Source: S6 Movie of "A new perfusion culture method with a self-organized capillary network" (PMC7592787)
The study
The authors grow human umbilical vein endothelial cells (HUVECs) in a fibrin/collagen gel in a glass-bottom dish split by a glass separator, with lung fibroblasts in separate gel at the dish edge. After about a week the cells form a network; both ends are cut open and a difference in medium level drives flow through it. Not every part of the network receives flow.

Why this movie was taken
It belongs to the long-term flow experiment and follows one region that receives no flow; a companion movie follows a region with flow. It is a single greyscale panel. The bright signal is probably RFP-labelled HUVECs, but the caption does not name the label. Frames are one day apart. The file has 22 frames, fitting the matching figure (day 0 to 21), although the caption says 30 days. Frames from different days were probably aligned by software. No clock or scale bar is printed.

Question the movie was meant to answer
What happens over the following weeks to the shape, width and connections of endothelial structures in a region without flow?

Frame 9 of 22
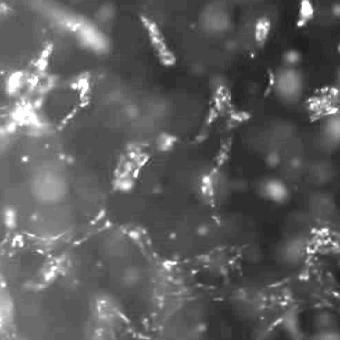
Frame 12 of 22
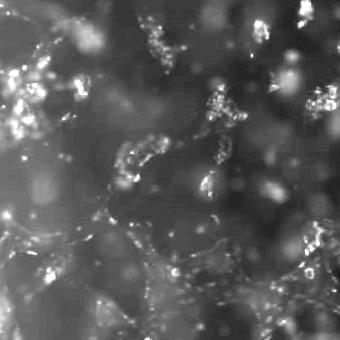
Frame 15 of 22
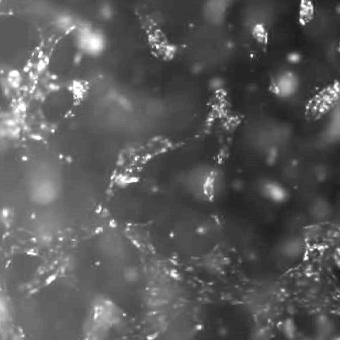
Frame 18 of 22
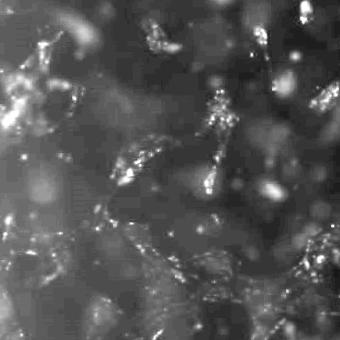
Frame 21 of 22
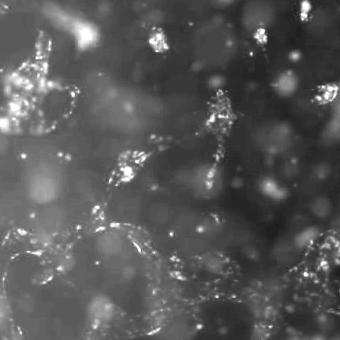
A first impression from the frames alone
A compact cell clump re-spreads into a thin arc after touching the upper wall, so rounding is not always a terminal state. Seen: the outer limb shortens from a broad segment to a compact granular clump by frames 10-12 and stays compact to about frame 16. A bright bead appears on the dim upper wall between clump and main mass in frames 13-14. In frame 17 the clump is joined to a thick band there, and in frames 18-22 the clump is gone while a long beaded arc outlines the gel island. Inference: renewed contact with the main mass may have let the clump's cells unfold, or its cells moved into the mass while others rebuilt the wall. Either contrasts with the isolated upper segment, which keeps shortening. This would make contact, rather than flow, a local switch between compact and spread states.

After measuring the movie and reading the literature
Clump empties into neighbour; arc was already there
In one unperfused spot of a lab-grown capillary network, a shrinking clump of vessel cells lost most of its signal between two daily images while a bright body travelled along the bridge into the neighbouring mass; the thin beaded arc left behind was already partly there and did not grow, so this looks like regression into a neighbour, not re-spreading.

First, the limits. This is one event, in 1 of 8 compact structures measured. Tracking cells, marking death and imaging in depth are not possible with a daily, single-label movie, and the signal balance came out incomplete.

The movie follows endothelial structures that receive no flow. At upper left, a large mass and an outer limb enclose an island of gel. The first reader saw the limb round up, touch the upper wall and re-spread as a thin arc.

Half of this holds. The limb compacts from 830 to 310 thresholded pixels between frames 1 and 16, then loses more than three-quarters of its signal between frames 17 and 18. On those days the bridge to the main mass brightens to 183 units, against 88 with SD 23 before. Frame 17 is blurred, but blurring frame 16 does not reproduce its band. From frame 18 to 22 a bright body on the bridge moves steadily inward, from x=65 to 46.

The re-spreading does not hold. Beads of the lower arc lie at nearly the same coordinates from frames 12-13, while the clump is whole, and arc signal does not rise afterwards. Only the upper right part thins into a beaded line where the clump had been. Nor is contact new: a dim bridge is there from frame 1. The central segment stays tethered below and still shrinks, so contact is not sufficient.

The best reading is late regression, in which part of the limb moves into its neighbour and leaves a residual wall. That the moving body consists of clump cells is inferred. Against it, the bridge gained about half of what the clump lost, the centroid shift to frame 18 equals pure loss, and an earlier bead moved inward without the clump emptying. Death and clearance may account for the rest, since TUNEL-positive debris occurs in non-flow vessels.

The paper reports disconnection, retraction, empty sheaths and cysts without flow. Fig 3b shows this field at days 0, 11 and 21, with no comment on the clump. Cells leaving a regressing branch for a neighbour are established in zebrafish and mouse, and disconnected islands are inferred to rejoin networks in rat. Two other movies held no comparable clump.

What remains is one probable case of known regression behaviour in a static human culture. It shows neither a reversal of rounding nor a contact switch.

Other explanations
1) Death or clearance of the clump, with the bridge body unrelated (cells already on the bridge being drawn in): fits the incomplete balance, the pure-loss centroid, the earlier inward bead, and the TUNEL-positive debris in non-flow vessels. Against: coincidence with bridge brightening and the joined band in frame 17. About 0.22, and partial death alongside transfer is likely.
2) Focus or plane change: the bridge is out of focus early and frame 17 is blurred. Against: remnant beads are sharp in frames 19-22, no blurred clump remains, and the body moves day by day. About 0.08.
3) Contact-triggered re-spreading of the clump into a long arc (first reader). Against: lower arc beads predate the loss, arc signal does not rise, bridge present from frame 1; the central segment stays tethered below (minimum contrast 20-63) yet keeps compacting, 1,572 to 600 px. For: the upper right of the arc thins into a beaded line only after emptying, and the isolated upper segment keeps shortening, 70 to 23 px. About 0.05.

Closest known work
Nearest: PMC4401649 (opened by passages): in zebrafish, cells leave a pruning branch and join the parent branches, leaving a last bridging cell. Same: a segment empties into a neighbour with a thin residual connection. Differs: hours, embryo, junction and nuclear imaging; pruning there was impaired without flow.
PMC4401640 (opened by passages): cells migrate from regressing segments into neighbours, leaving empty basement membrane; mouse and zebrafish, flow-guided.
PMC3655287 (opened by passages): disconnected islands are inferred to rejoin rat mesenteric networks during regrowth; islands were not followed over time.
PMC11767722 (opened by passages): month-long HUVEC culture with pruning of low-flow lumens; no clump emptying in the passages returned.
Left as new: only the setting, one late, quick emptying after about two weeks of compaction in human cells without flow.

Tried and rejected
Drift (at most 1.3 px). Defocus alone as cause of the frame 17 band. New arc formation. New contact in frames 13-14. Centroid shift as evidence of movement: rejected, equals the pure-loss null at frame 18. Full balance with the mass: its total ranges over 1,595-2,812 in frames 16-22. Flow and pericyte movies as controls: unsuitable. Searches for clump re-spreading: no direct match.

